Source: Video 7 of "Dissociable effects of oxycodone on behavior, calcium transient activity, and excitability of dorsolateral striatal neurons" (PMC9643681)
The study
The authors image calcium in the dorsolateral striatum or cortex of freely moving mice with head-mounted miniature microscopes, before and after the opioid oxycodone. They also use brain slices for electrophysiology and two-photon calcium imaging.

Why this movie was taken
It is the pre-drug recording of a before/after pair in a striatal slice (350 µm thick) from a D1-Cre mouse previously used for Miniscope recordings. Cre-dependent GCaMP6f (shown in grey, brighter when calcium rises) was delivered by virus to label direct-pathway medium-sized spiny neurons. These neurons do not fire spontaneously in slices, so the bath contains the potassium channel blocker 4-aminopyridine (4-AP, 100 µM) to promote activity. No oxycodone is present yet. Single panel, two-photon microscopy, 920 nm excitation, 40× water-immersion objective. The methods give a sampling rate of 3.81 Hz; the file has 600 frames. No clock or scale bar is visible in the frames supplied.

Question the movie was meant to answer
What calcium activity, if any, do labelled neurons in the slice show in 4-AP before oxycodone, and how does it vary over time?

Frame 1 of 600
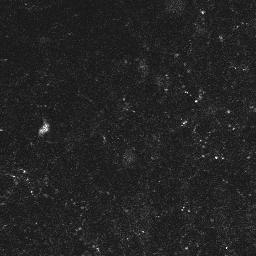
These direct-pathway medium-sized spiny neurons are probably mostly silent at this instant, with one candidate for raised calcium. They are D1-receptor-expressing GABAergic cells that project to the substantia nigra and internal pallidum. From other work, inward-rectifier potassium channels hold them at a very negative resting potential, so they need convergent glutamate input from cortex and thalamus to fire, and slicing severs many of those axons. At 100 µM, 4-AP blocks mainly Kv1- and Kv3-type channels, which prolongs terminal depolarization, increases transmitter release and makes the spiny neurons themselves more excitable. Spikes and synaptic depolarization then open voltage-gated calcium channels, and GCaMP6f brightens. The recording asks how much activity this drive produces before oxycodone.

One elongated, soma-sized body is far brighter than anything else and seems to taper into a thin process, as a neuron would. It could be caught in a calcium transient, but one frame cannot separate that from strong GCaMP6f expression or a damaged, calcium-loaded cell; a fall in signal would favour a transient. Several faint rounded patches are probably resting somata with little calcium-bound GCaMP6f. The scattered bright points may be dendrites, spines or axons crossing the optical plane, or autofluorescent granules.

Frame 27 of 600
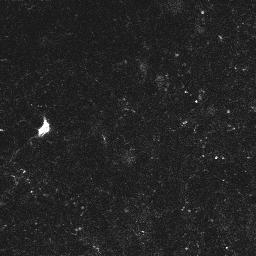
The brightest neuron fires off a calcium transient: its soma dims gradually through frame 23, then rises abruptly to far above its starting level by frame 27. That fall and jump settle the earlier doubt in favour of a living, excitable cell, with the first frame probably catching the tail of a previous event. The fast rise suggests a spike burst opening voltage-gated calcium channels, probably on a depolarization enhanced by 4-AP. The slower fall would reflect calcium extrusion, buffering and uptake, plus release of calcium from the indicator. A long, thin process is now visible running from the soma, so calcium probably rose there too; in other slices, spikes evoked at the soma of spiny neurons do back-propagate and open dendritic calcium channels (PMC6481990). The soma looks saturated, hiding the true peak.

A second, previously faint soma flashes first. It lights with a short tapering process by frame 20, peaks at frame 21 and is almost back to its faint level by frame 27. Taking each file frame as one 3.81 Hz sample, since no frame repeats, it leads the first neuron by just over a second, so these events look staggered rather than one synchronous discharge. Other candidate somata stay near baseline.

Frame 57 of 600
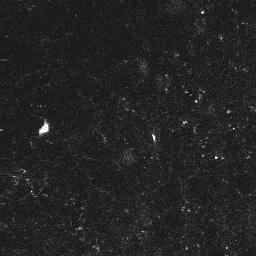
The brightest neuron clears calcium unevenly, with two small renewed rises, while a separate structure slowly fills with calcium. Its long process fades by about frame 35 and its soma is dimming when it brightens again at frames 40 to 41 and 45 to 46, as a few extra spikes would produce; after that the saturated area shrinks steadily. Thin processes generally clear calcium faster because they have more membrane per volume, though their dimmer signal also drops out of view sooner. At 3.81 Hz this interval spans about eight seconds, so repeated spiking explains the long soma signal better than impaired clearance.

A narrow, elongated structure, barely visible before, begins to brighten at about frame 46 and is still climbing toward its peak at frame 57. A row of beads and a few scattered points far from it rise over the same frames, so they probably belong to one cell whose arbor crosses the plane in places. This ramp takes some three seconds, unlike the near-instant rises of the two somata, and suggests sustained firing or slow release of stored calcium. A short segment beside one diffuse soma also swells, peaking near frame 45. The diffuse somata themselves show no clear transient.

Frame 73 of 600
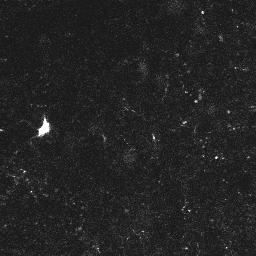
The brightest neuron fires a strong burst again, before its previous calcium load has fully cleared. Its soma dims until about frames 65 to 68, brightens slightly by frame 70, then jumps into saturation by frame 73, when its thick proximal process and thin ones on other sides also light up. Calcium therefore probably rises in the dendrites along with the soma. The preceding decline shows that clearance still works, which weakens the idea of badly impaired calcium handling.

At 3.81 Hz, about twelve seconds separate this burst from the strong one before frame 27, and six from the last small top-up. From other work, spiny neurons carry slowly inactivating Kv1 currents that delay and limit firing; 4-AP block of these could favour recurrent bursts, though recurring glutamate input could equally trigger them.

The narrow structure peaks near frame 62 and has lost about half its signal by frame 72, with its row of beads fading slightly ahead of it. Its fall begins well before this neuron's jump, so the two are not rising together. The diffuse candidate somata remain quiet, so 4-AP has not recruited the whole labelled population here.

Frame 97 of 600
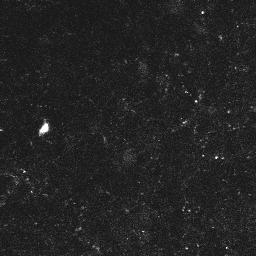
The brightest neuron fires a second burst on top of the last one, then clears. Its thin processes and part of its soma signal fade by frames 77 to 79, but the soma climbs again from frame 80 to a level at frame 83 as high as the first, and the proximal process brightens with it. The thin processes relight only weakly. At 3.81 Hz the two bursts are less than three seconds apart, so calcium from the first was still present when more entered; saturation hides the true size of both. Paired bursts like this explain a long soma signal without requiring poor clearance. Prolonged depolarization under 4-AP is a plausible cause, but calcium imaging at this rate cannot resolve the spikes.

The narrow structure fades to near background by about frame 86, completing a slow transient of roughly ten seconds that does not follow the bright neuron's bursts. In other striatal slices, putative neurons show slow transients with a median of about 18 seconds that depend on stored calcium rather than spikes (PMC3893197), so store release is a candidate alongside tonic firing. The short segment beside one diffuse soma swells again near frame 87. The diffuse somata still show no clear rise, so activity remains sparse.

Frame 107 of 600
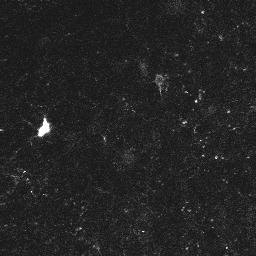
The brightest neuron bursts again, and the second spiny neuron joins it shortly afterwards. The first soma keeps clearing calcium until about frame 102, then jumps by frame 104 and relights its thick proximal process. By frames 106 to 107 its thin processes are clearer and the soma slightly fuller, suggesting that spiking continued. At 3.81 Hz this burst follows the last one by about six seconds, after gaps of under three to six seconds, so the cell fires repeatedly but not like a fixed clock.

The second soma, only faint at frame 105, brightens by frame 107 together with its short, tapering process. This appears to be the same cell that flashed at frame 21, which makes it a repeat participant. Then it led the bright neuron by just over a second; now it trails by just under one. Shared glutamate input enhanced by 4-AP is possible, but the reversed order and only two coincidences also fit chance. Direct excitation between them is unlikely because both are GABAergic. The other diffuse somata remain quiet.

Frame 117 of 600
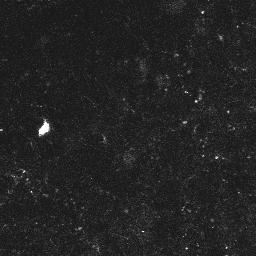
The second spiny neuron completes a brief calcium transient while the brightest one is still clearing its burst. The second soma peaks around frame 108, has lost half its rise by frame 111, and by frame 116 is back to a faint patch. At 3.81 Hz, that is half clearance in under a second and near-full clearance in about two, reasonable for GCaMP6f after one or a few spikes. This cell therefore fired briefly and stopped, so 4-AP does not hold every recruited neuron in prolonged depolarization.

In the brightest neuron, the thin processes disappear and the proximal process dims and narrows, with no clear new burst. Its soma remains saturated, probably because it fired more spikes or carries more GCaMP6f, which itself binds calcium and can slow its decay. The two cells' different durations suggest that any shared input that started them did not dictate how long each fired. The other diffuse somata stay quiet.

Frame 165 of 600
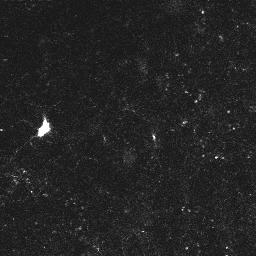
The brightest neuron tops up its calcium once more, clears for several seconds, then fires a strong burst. Its soma rises by about a quarter at frames 124 to 126 and its proximal process brightens a little, as a short volley would produce. It then dims steadily, leaves saturation around frames 149 to 157, and is saturated again by frame 160. Its thick proximal process relights, along with several thin ones, including a long process extending far from the soma, so calcium probably rose well into the dendrites or axon. At 3.81 Hz, the top-up and this burst are nearly nine seconds apart, widening the range of intervals.

After the top-up, calcium takes four to five seconds to fall by half with no further rise. Slow clearance of a large, repeatedly renewed load, or heavy buffering by GCaMP6f, may therefore contribute, although weak spiking could be hidden.

The narrow structure, dark since about frame 90, starts another slow ramp near frame 158 and is well up by frame 165, together with its row of beads. This onset is almost simultaneous with the burst; shared glutamate input could link them, but chance remains possible. The diffuse somata stay quiet.

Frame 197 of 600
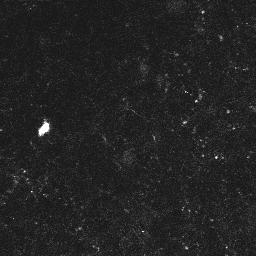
The brightest neuron keeps firing for several seconds, then stops and clears calcium, first from its fine processes and then slowly from its soma. The soma holds a flat, near-maximal level until about frame 174, and the long process stays lit through about frame 173. Fine processes clear quickly, so their sustained signal points to continued spiking for about four seconds at 3.81 Hz rather than one volley, though saturation flattens the soma trace. The long process is largely gone by frame 176, and the proximal process shortens and fades by frame 197. Slight shoulders in the soma's decline near frames 184 and 191 may be weak further spiking.

The narrow structure peaks around frames 175 to 178, has lost half its rise by frame 188 and is almost at background by frame 197. Its beads fade several frames earlier, as thinner parts of one cell would. This repeats the slow, rounded shape of its first transient, so it is a property of that cell and not a copy of the bright neuron's burst. The diffuse somata show no clear transient, so activity in 4-AP remains sparse.

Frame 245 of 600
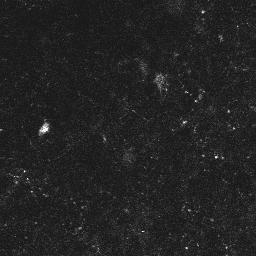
The brightest neuron fires two modest volleys while still recovering, and the second spiny neuron fires on its own soon afterwards. The bright soma dims until frame 212, jumps back by frame 214, then rises again from frame 221 to 226. Its proximal process brightens slightly with each, but the thin processes barely respond, so these were probably smaller spike volleys than at frame 165. At 3.81 Hz, about fourteen seconds had passed since the start of that burst, and the two volleys are only about two seconds apart. The soma then clears, leaving saturation enough by frame 245 for internal unevenness to show.

The second soma, faint through frame 241, is bright by frame 244 with its short process, its third brief event. It lights about four seconds after the bright neuron's last volley and without a new one, weakening the idea that one shared input drives both every time. Separate glutamate inputs or different intrinsic excitability under 4-AP would fit. The short segment beside one diffuse soma swells near frame 204, but the diffuse somata themselves stay near baseline.

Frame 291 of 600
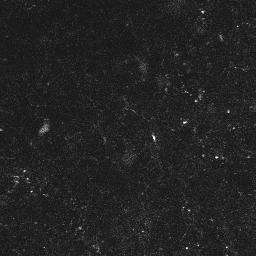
The brightest neuron clears calcium apart from one small event, while the narrow structure begins another slow ramp. The bright soma leaves saturation, then brightens by more than a third between frames 264 and 266 and loses most of that gain by about frame 275. The rise stands well above frame-to-frame noise, but no process visibly relights, so it was probably a few spikes. It comes about eleven seconds after the previous volley at 3.81 Hz, and by frame 291 the soma is dim and uneven, close to its lowest level so far. Continued 4-AP therefore does not guarantee strong bursting; intermittent glutamate input, or slow recovery of excitability after a heavy calcium load, could explain the lull.

The second spiny neuron's transient is brief again: its soma is close to baseline by frame 250, within about two seconds of its peak.

The narrow structure starts to brighten near frame 282 and is past half its eventual climb by frame 291, with its beads brightening too. This is its third slow transient in the same place, and it starts without a burst in either neuron, again favouring staggered activity. The other diffuse somata show no clear transient.

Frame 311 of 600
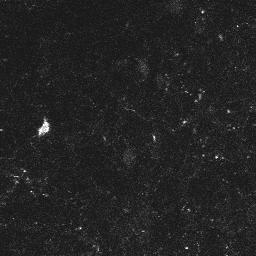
The brightest neuron fires twice in this stretch, first moderately by frame 294 and then again by frame 311. The first rise nearly doubles the soma signal, halves in under two seconds at 3.81 Hz and is mostly gone by frame 308. This cell can therefore clear a moderate load quickly when it starts from near baseline, so the slow recoveries after its earlier bursts probably reflect stacked firing, heavy calcium loading and a saturated signal more than impaired clearance. Both events relight the thick proximal process, though only modestly, and the thin processes barely rise, as expected if fewer spikes carried less calcium entry into the neurites. The soma's slightly darker interior may be a nucleus excluding GCaMP6f, which would suit an intact cell.

The narrow structure peaks near frame 299 and has lost about half its rise by frame 310. The neuron's first event comes some two and a half seconds after that structure began its ramp, and the second while it is falling, so shared input is possible but not indicated. The diffuse somata stay quiet.

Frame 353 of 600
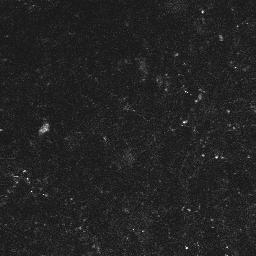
The brightest neuron fires once more, giving three calcium events in close succession. Its soma dims through frame 325, then brightens in two quick steps by frame 330 with its proximal process, and falls back to a dim, uneven body by frame 353. At 3.81 Hz, the three events are spaced by a little over four seconds. Clustering like this could come from a spell of stronger glutamate input or from a temporary rise in the cell's own excitability under 4-AP; calcium alone cannot distinguish them.

The latest rise halves in under two seconds, against four to five seconds after the stacked bursts before frame 150, and no long thin process clearly lights. This supports the idea that a smaller calcium load, probably from fewer spikes, clears sooner.

The narrow structure fades to background by about frame 325 and does not relight with this event, so any input shared with the bright neuron does not recruit both each time. The diffuse somata remain quiet.

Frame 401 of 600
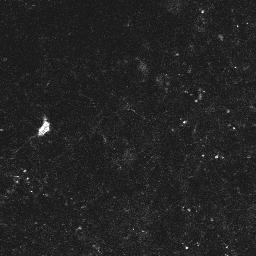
The brightest neuron pauses for longer than at any time so far, clears nearly all of its calcium signal, and then bursts from that low level. Its soma dims steadily through frame 393, until it is not far above the quiet diffuse somata. By frame 400 it is close to saturation again, with its thick proximal process and the thin one opposite relit, so calcium probably rose in the neurites too. The jump takes under a second at 3.81 Hz, against about seventeen seconds of visible decline.

About nineteen seconds separate this burst from the start of the last one, so the cluster of three events ended in a real pause. Bursting therefore does not need leftover calcium, and the near-return to baseline argues against chronic calcium overload. It also suggests that the cell stands out largely because it is active, though it may still carry somewhat more GCaMP6f. Renewed glutamate input or recovered excitability under 4-AP could trigger the burst. The second neuron and the narrow structure stay quiet, and no other labelled soma clearly joins.

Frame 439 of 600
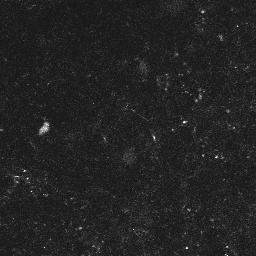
The brightest neuron enters a second cluster of calcium events after its pause. Following the peak at frame 400, its soma loses half its rise by frame 406, jumps back to a similar level by frame 414 with its thin process relit, fades to frame 429, then brightens more modestly by frame 431. At 3.81 Hz, these events start about four to five seconds apart, like the earlier cluster of three. Repetition of this pattern suggests alternating spells of higher and lower excitability or glutamate input under 4-AP, rather than independent random bursts, though two clusters are few.

Half clearance within about a second and a half suggests that each volley was short. Since this cell can clear so fast, the slow decay after the frame 165 burst more likely reflects prolonged firing or a larger calcium load than a fixed limit set by GCaMP6f.

The narrow structure begins its fourth slow ramp near frame 435, along with its beads, while this neuron is dimming. Its onset follows the neuron's last small volley by over a second, too loosely to indicate a shared trigger. The diffuse somata stay quiet.

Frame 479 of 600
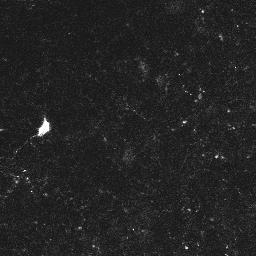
The second spiny neuron and the narrow structure are active while the brightest neuron pauses, and that neuron then fires another strong burst. The narrow structure reaches its peak near frame 452 and fades over the next twenty frames or so. The second soma, with its short process, flashes from frame 453, peaks at frame 456 as strongly as in its earlier events, and has lost half its rise by frame 459. That is its fourth brief event, again probably one or a few spikes, and it comes near the narrow structure's slow peak without any rise in the bright neuron.

The bright soma meanwhile dims through frame 474 to a weak, uneven body, then saturates by frame 479, about twelve seconds after its last rise began at 3.81 Hz. Its thick proximal process and a long, thin one opposite relight, so calcium entry probably extended well into the neurites, as expected if spikes invade them. The thin process looks patchy, and whether it is dendrite or axon is unclear. Another burst from near baseline again fits 4-AP leaving the cell able to recover between bouts. None of the three share an onset, which supports staggered, cell-specific recruitment over network-wide discharge.

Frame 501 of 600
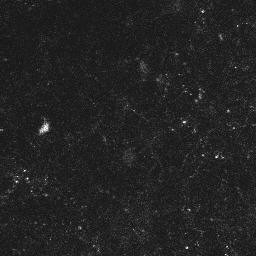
The brightest neuron clears the calcium from its latest burst in one smooth decline, with no sign of renewed firing up to frame 501. The long thin process fades first, with only a stub near the soma at frame 483 and nothing distinct by frame 486, a little over a second after the soma's peak at 3.81 Hz. The thick proximal process dims next, and the soma falls out of saturation between about frames 494 and 501. Half of its rise is gone in about three seconds. That is slower than after frame 400 but much faster than after frame 165, so the burst was probably intermediate in spike number or duration.

In both earlier clusters a second event came within about five seconds. None has appeared here in more than five, so strong bursts do not always start a cluster.

The bright points below this neuron barely change while its calcium falls, so they are probably autofluorescent granules or inactive processes rather than its active dendrites. The diffuse somata stay quiet.

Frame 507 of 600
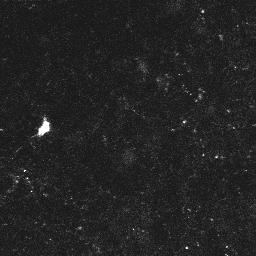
The brightest neuron stops clearing calcium and fires again in two steps. Its soma, already out of saturation, brightens by frame 502 with a stub of thin process, holds roughly level through frame 505, then climbs to full saturation by frame 507. Only with the second step does the long thin process relight clearly away from the soma, and the thick proximal process brightens too. A few spikes followed by a stronger burst would fit: calcium from the first would still be present when more entered, and the larger volley would raise it detectably in the neurites. Under 4-AP, a small depolarization that builds into a burst is plausible, as are two successive glutamate inputs about a second apart.

At 3.81 Hz, the first step comes about seven seconds after the frame 479 burst began, longer than the four- to five-second spacing inside the earlier clusters, so whether this is a cluster or a separate bout is unclear. The diffuse somata do not join in, so the renewed firing appears cell-specific.

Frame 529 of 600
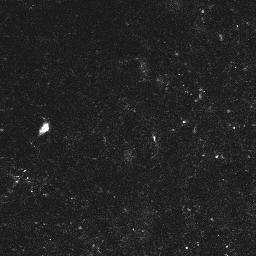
The brightest neuron stops firing strongly and clears its two-step burst, with calcium falling first in the neurites. The soma peaks around frame 510; the long thin process is nearly lost by frame 511 and gone by frame 514. The thick proximal process is still distinct at frame 511, then retracts to a faint remnant by frame 518. The soma shrinks slowly and stays near saturation at frame 529, about five seconds after its peak at 3.81 Hz. Its rise takes almost five seconds to halve, against about three after the frame 479 burst. Calcium left over from the first step, a longer burst, or weak spikes hidden by saturation could each explain this slower recovery. No third event is visible.

The narrow structure begins a fifth slow ramp near frame 521, with its beads rising too, while the neuron is recovering. It has recurred every twenty to forty seconds or so with the same rounded shape, so this cell appears to follow its own schedule. The diffuse somata stay quiet.

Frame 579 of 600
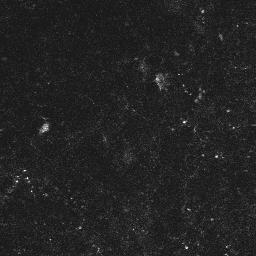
The brightest neuron fires once more and then quiets, and the second spiny neuron becomes active during its recovery. The first soma clears calcium until it is dim and uneven at frame 545, jumps by frame 547 to near saturation, and falls back to a weak, patchy body by frame 579. At 3.81 Hz, this rise comes between eleven and twelve seconds after the start of the two-step burst, too late to fit the four- to five-second clusters. The proximal process brightens and the long thin one relights faintly at frames 547 to 548, then both fade within about a second, so spikes probably still invaded the neurites but in a smaller volley. The soma's rise halves in under three seconds.

The second soma, faint through frame 576, is bright by frame 579 along with its short process. It last fired near frame 456, which makes it a rare, repeat participant with a fifth event. The narrow structure peaks near frame 533 and is already fading when the bright neuron refires, reaching background by about frame 552, so 4-AP still recruits these elements independently.

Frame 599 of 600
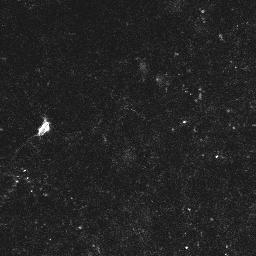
The second spiny neuron finishes a brief transient, and the brightest neuron then ends its pause with another strong burst. The second soma peaks at frame 581, has lost half its rise by frame 584 and is near baseline by about frame 592, some three seconds at 3.81 Hz, so it again probably fired only a few spikes. The brightest neuron stays dim throughout, so that firing did not visibly recruit it.

Between frames 596 and 599, under a second, the brightest soma jumps to near saturation. Its proximal process and the long thin one light too, so calcium probably rose in the neurites as spikes invaded them. The rise comes about thirteen seconds after the one at frame 547, within its irregular range. The bright points near the thin process's path do not brighten, supporting the view that they are not its active dendrites.

Before oxycodone, then, 4-AP is accompanied by sparse, staggered activity here: one repeatedly bursting neuron, a second that flashes briefly five times, a slow arbor that ramps on its own rhythm, and a mostly quiet remainder.

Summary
Direct-pathway spiny neurons rest at very negative potentials and, from other work, need convergent glutamate input to fire. By blocking potassium channels, 4-AP probably strengthens both transmitter release and intrinsic excitability; spikes then admit calcium that GCaMP6f reports. No frame repeats, so if each is one 3.81 Hz sample, the movie lasts about 157 seconds.

One neuron dominates, with at least 21 calcium rises. Strong bursts begin near 6, 18, 21, 27 and 41 seconds (frames 24, 69, 79, 102, 157), with smaller top-ups between and after them. Clusters of three events start near 77 and 104 seconds, the second after the longest gap, about 19 seconds. Further bursts start near 124, 132, 143 and 156. Strong bursts light its neurites too, which clear before the soma. A second neuron flashes briefly five times, near 5, 28, 64, 119 and 152 seconds. A narrow structure and beads scattered across the field rise and fall together five times, each over about eight to eleven seconds. Most diffuse somata stay quiet.

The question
The movie answers this partly. It clearly shows sparse, staggered calcium activity before oxycodone. One soma changes from dim (frame 291) to near-saturated with lit neurites (frames 107, 479, 599), at intervals of roughly two to nineteen seconds. The second soma is bright at frames 107 and 456 and faint at 291, 479 and 599. The narrow structure is bright around frames 62, 178, 299, 452 and 533. Neither the second soma nor the narrow structure shares onsets with the dominant neuron more often than shuffled timing would predict, and no network-wide discharge was seen. Saturation hides amplitudes, spikes are unresolved, and without a 4-AP-free recording the movie cannot show that 4-AP caused the activity. One plane dominated by one cell cannot represent the population.

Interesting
The dominant neuron's recovery varies with its recent firing. Its calcium takes about four seconds to halve after early stacked bursts, nearly nine after the sustained burst at frame 165, about two between frames 266 and 431, and three to five again after frame 474. Event counts do not climb: twelve rises by frame 300, nine afterwards. Load and repeated firing explain this better than a steady drift, though clipping distorts it and slow focus drift may lower late neurite signals. Patch recording during imaging, then blocking AMPA and NMDA receptors, would separate input from intrinsic bursting.

The narrow structure and its beads ramp for about three seconds and recur every 23 to 40 seconds, unlike the abrupt rises of the two somata. One arbor crossing the plane, firing tonically, would fit. So would slow store-released calcium, which in other striatal slices persists without spikes and depends on mGluR5 (PMC3893197). I am confident of the co-activity, not its cause; blocking sodium channels or mGluR5 would test it.

The thin processes light strongly with the largest bursts and little or not at all with small ones. Spike invasion may depend on burst strength, or small signals may escape detection. A dye fill and fast line scans with counted spikes would identify the long process and test this.

